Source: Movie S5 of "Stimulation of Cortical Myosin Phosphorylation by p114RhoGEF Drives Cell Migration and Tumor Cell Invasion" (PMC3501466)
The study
The authors use siRNA to deplete p114RhoGEF, an activator of the small GTPase RhoA that binds non-muscle myosin IIA, in cultured human epithelial and tumour cells, and test what it does in movement of cell sheets and of single cells.

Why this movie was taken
It is the p114RhoGEF siRNA condition of a set of three; the companion movies show control siRNA and siRNA against GEF-H1, another RhoA activator. The cells are MDA-MB-231, an invasive human breast cancer line. They were plated on Matrigel, covered with a further layer of Matrigel (2.5 mg/ml) so that they sit in a 3D matrix, and filming began about 16 hours later at 37°C. Single panel, greyscale transmitted light, no fluorescent marker, 5x objective. 79 frames over 12 hours, so about 9 min apart. No clock or scale bar is printed.

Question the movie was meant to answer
What shape do cells treated with p114RhoGEF siRNA have in a 3D matrix, and how, and how far, do they move?

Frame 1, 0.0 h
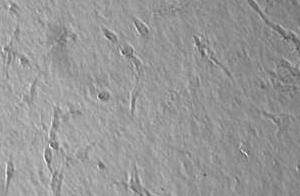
These MDA-MB-231 breast cancer cells sit in Matrigel, a soft basement-membrane gel of laminin and collagen IV, where a cell can move in two broad ways. In the elongated, mesenchymal mode, Rac-driven actin polymerisation extends a protrusion, integrins grip the matrix, proteases may open a path, and myosin II pulls the rear forward. In the rounded, amoeboid mode, RhoA acts through ROCK to drive strong cortical myosin contraction, which raises internal pressure, pushes out blebs and squeezes the body through gaps. MDA-MB-231 cells are known to use both. Because p114RhoGEF activates RhoA and binds myosin IIA, its depletion tests whether this exchange factor supplies the contractility that sets shape and drives movement.

About 16 hours after embedding, most of the depleted cells are already polarised and elongated: spindles with tapered ends, some with long thin processes, a few branched. Several lie end to end in chains, so they may be touching or sharing a track in the matrix. Only a few are compact and round, and these could be amoeboid, dividing or dying; faint outlines are probably cells at other depths. The elongation fits weak cortical contractility, but a single frame without the control cannot attribute it to the knockdown, and it says nothing yet about movement.

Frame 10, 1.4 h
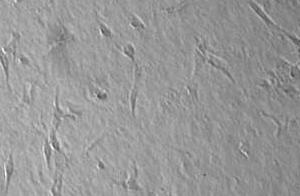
The depleted cells are actively remodelling their protrusions, but most cell bodies have moved less than about one length in 1.4 h. This is the elongated mode: processes extend and retract while the body lags. In the left-hand chain, one cell sends out a thin process along the chain axis beside a forked neighbour or branch, and the compact cell below it draws out into a spindle with a trailing or exploring process. A faint, spread cell nearby narrows to a thread. The clearest travel is at the upper-right edge, where one cell slides out of view and another elongated cell reaches along the same line, consistent with a shared matrix track.

Protrusion, probably Rac-driven, clearly persists; slow body advance could reflect weak myosin pulling, firm adhesion or matrix resistance, which only the control can separate. The round cell becomes irregular and two-lobed from 0.5 to 0.9 h, then compacts again. That could be blebbing, an attempted division or injury, so its cortex can still change shape, but it barely migrates.

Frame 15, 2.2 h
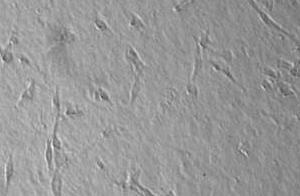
Depleted cells can still shorten and release their tails, so protrusion is not their only working step. In the pair near the centre, the upper cell withdraws its side process and becomes oval by about 1.8 h, then elongates again and slides against its partner, whose far tip pulls back between 2.0 and 2.2 h. To their right, a spindle lets go of its forked neighbour by about 1.7 h, gathers its rear and sends a thin process away from it. The left-edge spindle rounds up. Residual actomyosin tension, from incomplete knockdown or other RhoA activators, probably drives these retractions, though elastic recoil after adhesions detach could contribute.

In the left-hand chain, the forked "branch" separates, so it was probably a neighbouring cell; the remaining cell straightens along the chain. The formerly compact, lobed cell now draws out a tapered end, making death less likely. Net travel remains mostly within a body length, with shape cycling outpacing displacement.

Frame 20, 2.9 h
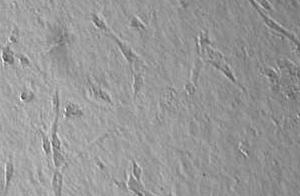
The depleted cells are still exploring mainly by protrusion. A thin process bridges the isolated upper-left cell and the central pair by 2.6 h; by 2.8 h the pair's upper cell has stretched along that line, forming a continuous strand by 2.9 h. Contact guidance along a shared track or pulling through cell contact could explain this. Beside the left-hand chain, a spindle sends a thin process away from the chain, then shortens its rear and advances slightly, a small but complete mesenchymal step.

A tapered cell left of the chain draws in both ends within about 10–20 min and stays round through 2.9 h without travelling. Cortical contractility is therefore probably still available, perhaps through another RhoA activator. This could be mitotic rounding, which in other cells uses Ect2 to activate RhoA, or a temporary loss of adhesion; without displacement it is not evidence of amoeboid migration. The compact cell beside the chain abruptly broadens at 2.8 h, but most bodies remain nearly in place.

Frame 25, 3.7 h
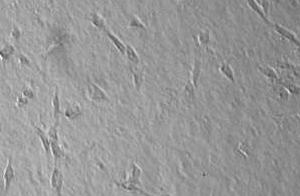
The round cell left of the chain was in mitosis. It elongates at 3.5 h and by 3.7 h has become two small, round daughters side by side, after staying round for about an hour. This confirms the mitotic option raised earlier. In other cells Ect2 activates RhoA both for mitotic rounding and for the furrow (PMC3763371), so these cells probably retain enough RhoA and myosin II activity to divide. Because a different exchange factor can supply that RhoA, the division says little about the cortex that p114RhoGEF serves, and mitotic rounding should not be counted as amoeboid migration.

Elsewhere, the elongated mode continues. The central strand resolves into two spindles end to end above the lower cell, without prior rounding, so its stretched "upper cell" was probably two overlapping cells sliding apart along one track. The spindle to their right withdraws both long processes by about 3.5 h and shortens into a teardrop, with little body travel. Beside the left-hand chain, the side spindle extends away from its neighbours, again reaching further than its body advances.

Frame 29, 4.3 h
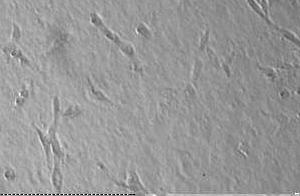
The depleted cells keep switching between spindle and compact shapes, with little net travel. The lower-left edge spindle draws in both long ends within about 10 min and stays round and in place through 4.3 h. Given the division seen earlier, this may be mitotic rounding, but no furrow is visible yet, so detachment remains possible. The two daughters are still round and side by side about 40 min after separating, probably because they have not yet rebuilt adhesions. At the left edge, the compact mass that formed when a spindle rounded by 2.2 h comes apart into two small bodies by 3.9–4.0 h, and one slides roughly half a body length to meet its neighbour. This could be another division, but two cells already lay close together there, so separation of overlapped cells is as likely.

Protrusion continues elsewhere. The teardrop cell right of centre narrows and regains a contact or thin process toward its upper neighbour, which has itself stretched into a spindle. Near the lower edge, a branched cell keeps a long thin process out to a small, stationary body beside it. The top cell of the left-hand chain instead pulls back its free tip, so contraction again shortens a cell without carrying it far.

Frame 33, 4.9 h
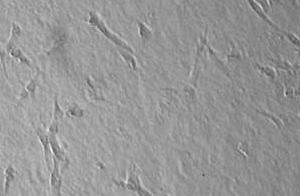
A second depleted cell has probably divided. The rounded cell at the lower-left edge turns within one frame, by 4.5 h, into two stacked lobes that persist at 4.6 h, then draw out into one tapered outline along the same axis by 4.9 h. It had been round for only about half an hour, so fast mitosis fits; a ragged re-spreading cell is the alternative until the two bodies part. The first daughters, round until 4.5 h, put out thin processes by 4.6 h and become angular and tapered by 4.9 h, over an hour after separating; this probably reflects renewed integrin adhesion and actin-driven spreading.

The clearest travel is in the central strand: the lowest cell narrows and slides along the strand's axis by roughly half a body length or more, while the cell above stretches behind it, consistent with a shared track. A pale cell that had been at the strand's foot fades just before, so part of this may be that cell regaining contrast. Elsewhere, the branched cell near the lower edge loses its thin link by 4.5 h, and the chain's top cell reaches sideways toward its now compact neighbour. A spindle reappears at the right where a branched cell faded near 2.2 h, so that cell probably left focus and returned, and some vertical movement may go uncounted.

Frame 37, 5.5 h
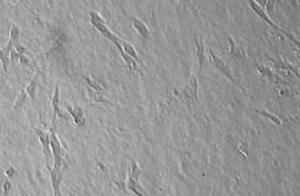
Depleted cells can complete division: the two lobes of the lower-left edge cell draw apart by 5.1 h, joined by a thin waist, and are two small, separate bodies by 5.4–5.5 h. The rounding before was therefore probably mitotic, with enough RhoA and myosin II activity for a furrow. The daughters are again compact about an hour after the two lobes first showed, so they have not yet settled into spindles. The earlier daughters meanwhile stretch into tapered cells, reaching away from each other.

Migration remains elongated and short-range. The top cell of the left-hand chain slides free end first along the chain axis by roughly half a body length, drawing its rear into a thin tail still linked to the chain and putting a foot toward its neighbour. In the central strand, the upper cell extends its tip past the lower cell while its rear stays put, so the two now lie alongside each other. Right of centre, the forked pair parts by 5.1 h; one partner withdraws its tip and the other thickens into a spindle, consistent with working adhesion release and residual contractility.

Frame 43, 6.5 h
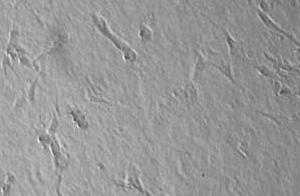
Depleted cells can undo an advance: the top cell of the left-hand chain loses its foot toward the compact neighbour and draws in its free end by 6.0 h. Its body then slides back to the chain, cancelling much of the earlier gain. Matrix or cell contacts at the chain end probably hold better than those at the front, so residual contractility or elastic recoil pulls the body back.

Several cells also round up. The isolated cell beside the central strand does so by 6.0 h and stays put; the chain's left spindle withdraws its long tail between about 6.0 and 6.3 h and gathers into a round body; and the strand's lower cell becomes bulbous by 6.5 h. Some may be entering mitosis, but no furrow is visible. Cortical tension evidently remains available, without amoeboid travel.

Right of centre, two spindles become angular and reach toward each other, apparently touching from 6.2 h. The right-hand spindle fades to a thin outline by 5.8 h, by flattening or leaving focus.

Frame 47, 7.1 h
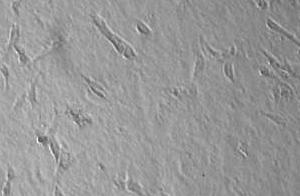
Most of the cells that rounded did so only transiently, so shape cycling again outpaces travel. The central strand's lower cell is a round knob until 6.9 h, then flattens and stretches along its partner by 7.1 h; the isolated cell beside it becomes a short spindle. Neither shows two daughters, making my suggestion of mitotic entry less likely for both. The chain's left cell stays round and in place.

Adhesion release also continues. The touching spindles right of centre part by 6.6 h; by 7.1 h the lower one has shortened, while the upper has gathered toward another neighbour. At the upper right, a spindle withdraws its inner end between 6.9 and 7.1 h, separating from the cell behind it. Residual actomyosin or elastic recoil could drive this.

The compact cell beside the chain turns broad and ragged from 6.6 h but barely advances. This could be ruffling, blebbing or early death; the resolution cannot decide.

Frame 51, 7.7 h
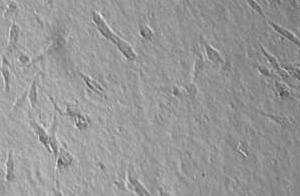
Depleted cells are again leaving the rounded state by rebuilding polarity rather than migrating while round. The left cell of the left-hand chain stays compact until 7.4 h, broadens at 7.5 h and by 7.7 h is a tapered spindle along its neighbour. No daughters are resolved, but it had been round for about an hour, as long as the first dividing cell, so an overlapped division is as possible as transient loss of adhesion. The ragged cell beside the chain gains a long thin process by 7.5 h, while its body gathers at the opposite end. If the process is its own, early death is less likely.

Rounding also recurs: a pale, spread cell at the chain's lower end gathers into a round body by 7.5 h, the isolated cell beside the strand becomes compact again, and an upper-left cell separates from its partner and rounds by 7.7 h, so cortical tension persists. Right of centre, the lower cell extends to its upper neighbour by 7.2 h, then the two gather into one compact mass, probably by overlapping. At the upper-right edge, a round cell stretches toward the spindle ahead, rejoining that line, again consistent with contact guidance. Most net travel stays within a body length.

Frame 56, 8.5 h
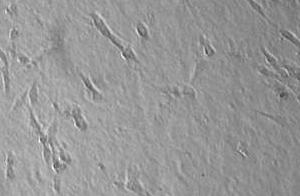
Rounding in the left-hand chain may again have been mitotic. The pale cell at its lower end, round since about 7.5 h, resolves by 8.3–8.5 h into two small bodies side by side. That fits a division after less than an hour of rounding, but in so crowded a cluster two overlapped cells coming apart would look alike. The chain's upper cell extends a thin process to the spindle above by about 8.2–8.3 h, while its lower part lengthens beside its neighbour: it stretches both ways without a clear net advance.

The clearest travel follows a line already occupied by other cells. At the upper-right edge, the leading spindle draws in its rear and slides outward by roughly half a body length, while the cell behind sends a thin process along the same line, again fitting contact guidance. Beside the chain, the ragged cell's long process bends and separates by 8.2 h. A small body stays at its far end while the ragged cell gathers into a smoother, elongated form, making early death less likely; retraction and a separate thin cell both remain possible. The round upper-left cell becomes angular without resolving two daughters, so its rounding was probably transient. Right of centre, the compact mass shortens to a single teardrop, so contraction persists; its second cell is not resolved and may lie beneath it or out of focus.

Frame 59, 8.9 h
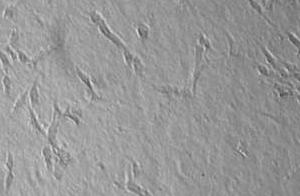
The depleted cells again lengthen along other cells within about 20 min. Beside the left-hand chain, a faint cell thickens and lengthens away from the chain until it meets the small body near the ragged cell by 8.9 h, so that body now looks like this thin cell's tip. The ragged cell narrows into a thin, branched form and draws toward the same point. Below, a lower chain cell parts from the spindle above it by 8.9 h. The chain now resolves one more cell here than before its left cell rounded, so an overlapped division is possible, though release of a hidden neighbour would look the same.

Right of centre, a pale spindle that has stayed in place for hours thickens between 8.6 and 8.9 h and lengthens until it reaches the teardrop cell above, while a body in the row at its base thins. Flow of its own body toward the new contact, with continued protrusion and residual contractility, could explain this, but a shift in focus or a body joining from the row cannot be excluded. At the upper-right edge, the trailing cell slides slightly outward; most others stay in place.

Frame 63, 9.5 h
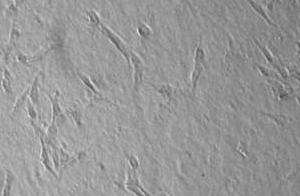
Depleted cells are pulling in one end while extending another, so the chain reorganises more than it travels. In the left-hand chain, the long left spindle gathers its body back toward its upper end between 8.9 and 9.5 h, leaving a thin tail to the junction. That fits residual actomyosin contraction with a rear contact that has not yet let go. Below the junction, a compact cell narrows into a spindle by 9.4 h, and a neighbour sends a thin, knob-tipped process sideways, into matrix free of visible cells.

The central strand's lowest cell extends along the strand's axis, while the top cell shortens and becomes distinct by 9.5 h. Right of centre, the upper cell withdraws its side process by 9.2 h and aligns with the long spindle, which then shortens. The clearest travel is a cell leaving at the right edge and the lower-left pair sliding outward. The isolated cell beside the strand stays round and in place, so rounding again brings no amoeboid travel.

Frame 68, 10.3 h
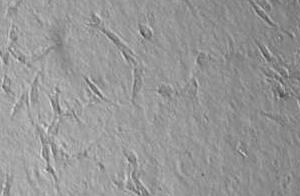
Depleted cells can still bring a whole body forward or back, not just extend protrusions, but mostly along other cells. The left spindle of the left-hand chain finishes its retreat: its body shortens by 9.8 h, reaches the pair above by 10.0 h, and by 10.3 h has merged in outline with them. A thin strand still runs to the junction, probably its unreleased tail, so contraction outpaced rear release. Lower in the chain, what looked like one spindle resolves by 9.8–10.0 h into two cells, the lower sliding outward.

The central strand's lowest cell slides roughly half a body length along its axis while another spindle fills in behind, again fitting contact guidance. Right of centre, the aligned cells draw apart, leaving a thread between them; the lower one spreads into a triangle toward the compact cell beside it. The ragged cell near the chain thins into a branched process, by stretching or flattening. The isolated round cell stays put, so rounding still brings no amoeboid travel.

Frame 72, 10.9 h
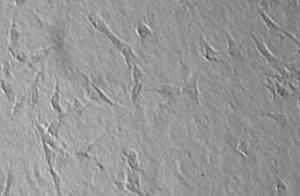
Depleted cells are still taking small mesenchymal steps. The spindle between the left-hand chain and the central strand slides along its own axis by roughly a third of its length from 10.6 h, leaving a thin tail behind. At the upper right, the leading spindle draws in its rear as its front process lengthens outward. In both cells, residual actomyosin probably pulls the body along behind a gripping front.

Elsewhere, contacts turn over with little net travel. Right of centre, the upper cell loses its thread to the triangular cell by about 10.6 h, gathers, then regrows processes; the compact cell flattens into a spindle by 10.6 h and links to the triangle by 10.9 h. Beside the chain, a branched process disappears by 10.6 h and a small, compact body shows there later, fitting retraction, though a focus shift is possible. The strand's knob-like top end re-elongates. The isolated round cell barely shifts and shows no furrow, so its rounding remains unexplained.

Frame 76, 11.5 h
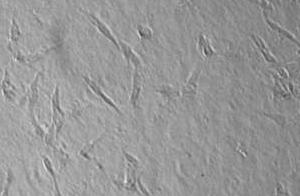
Depleted cells can still complete the last step of mesenchymal migration, letting go of the rear. At the left-hand chain's junction, the lower spindle thins at its inner end by 11.2 h, then detaches within one frame, by 11.4 h. Its rear draws in to a blunt end, leaving a gap that widens slightly by 11.5 h. Slow stretching followed by abrupt release suggests tension built up against a held rear; residual actomyosin probably supplied it, with elastic recoil helping. Above the junction, another spindle lengthens toward it, probably overlapping a neighbour.

The spindle between the chain and central strand pushes its front on by about a further third of its length, while thin parallel strands appear along and behind its rear by 11.1–11.2 h. Its tail may be thickening, but a second thin cell lying along the same line fits the side-by-side strands better. The strand's upper part resolves into two spindles by 11.5 h, without rounding, again fitting overlap. Right of centre, the upper cell withdraws side processes and compacts as the triangular cell reaches toward it. The isolated round cell still neither travels nor visibly divides.

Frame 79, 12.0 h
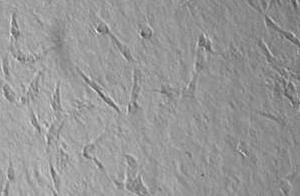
The depleted cells end the movie as they began, mostly elongated and reshaping faster than they travel. In the central strand, the upper spindles part from the lowest cell by 11.8 h, and the topmost then draws in its long process and rounds within one frame, still touching its neighbour at 12.0 h. Such fast rounding points to residual cortical actomyosin; mitotic entry or lost adhesion could trigger it, and the movie ends too soon to tell.

The spindle between the chain and the strand reaches the strand's foot and its outline grows mainly at the rear, to about twice its length an hour earlier. Growth away from the direction of travel favours a second cell in line over one stretched cell. The spindle that let go of the left-hand chain gathers into a compact body by 11.7 h, then re-elongates as it shifts slightly outward, so release is followed by renewed polarity. Right of centre, the triangular cell's process reaches the compact cell by about 11.8 h and thickens, probably as its body flows in.

Across 12 h, protrusion, retraction and division all persist, with mainly short-range elongated movement and no clear amoeboid travel. The movie alone cannot say whether p114RhoGEF loss causes this.

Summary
MDA-MB-231 cells in Matrigel move in elongated form by extending an actin-driven protrusion, gripping the matrix, pulling the body forward and releasing the rear. RhoA and myosin II normally help with pulling and release. The depleted cells were mostly spindles at 0 h and remained so at 12 h, although individual cells repeatedly lengthened, branched and rounded.

Protrusion persisted throughout, but bodies usually advanced by less than a length, and some advances were reversed (5.5–6.5 h). Fuller steps occurred mainly along other cells, as in the central strand (4.9 and 10.3 h). Tail release at 11.2–11.4 h showed that rear detachment still works, probably through residual contractility with elastic recoil. One cell, round for about an hour, divided by 3.7 h and its daughters re-polarised by 4.9 h; a second, round for about half an hour, probably divided at 4.5 h. Crowded left-hand chain cells may also have divided (7.5–8.9 h). Other cells rounded without visible division or amoeboid travel. Enough contractility therefore remains for rounding, furrowing and release. Other exchange factors could supply it: Ect2 activates RhoA in mitosis (PMC3763371) and at the retracting rear in 3D matrix (PMC6863396).

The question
The movie partly answers it. The depleted cells are predominantly elongated, often spindle-shaped and sometimes branched, as the frames at 0, 3.7, 9.5 and 12.0 h show. They move mesenchymally, by protrusion, body pulling and rear release, often along neighbours. Most travel is within about one body length, frequently back and forth, although a few cells leave the field. Rounded cells barely migrate: the isolated cell beside the central strand stays nearly in place from 7.1 to 12.0 h.

The companion movies limit what this means. Cells given control or GEF-H1 siRNA are also mostly elongated, many in chains, so elongation by itself is not an effect of depletion. Over about 1.1 h, median displacement of the visible bodies was roughly 40% smaller in this field than in the control field, and smaller still with GEF-H1 siRNA. However, cell outlines here overlapped their earlier positions less than the control's did, so shape kept changing. With one field each, crowded cells and unequal contrast, a defect in travel is suggested at most. There is no printed scale, and movement in depth is uncounted.

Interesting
First, the isolated cell beside the central strand compacts by about 7.7 h and is still compact at 12.0 h, far longer than the hour or less of rounding before the two divisions. It could be arrested in mitosis, poorly attached or dying. I am confident of the rounding but not its cause; a histone reporter, a death dye and longer filming would separate these.

Second, daughters may be slow to rebuild polarity. The first pair took over an hour after separating, and the lower-left pair were compact again more than an hour after their two lobes appeared, whereas a control cell that divided at 6.0 h had spread daughters by 6.6 h. The timings are fairly clear but come from very few cells; many tracked divisions and rescue with siRNA-resistant p114RhoGEF would test it.

Third, cells reuse lines occupied by others, as in the central strand and upper-right line. The spindle between the left-hand chain and the strand brought its whole body forward by just over a third of its length at 10.3–10.9 h, then appeared to double in length by 12.0 h, largely at its rear, probably because a second cell lies in line behind it. Earlier cells may have opened or aligned matrix, or contacts may guide followers. Control cells also form such chains, so this is not specific to depletion. A membrane label, labelled laminin, protease inhibitors and sparse plating could test the cause.

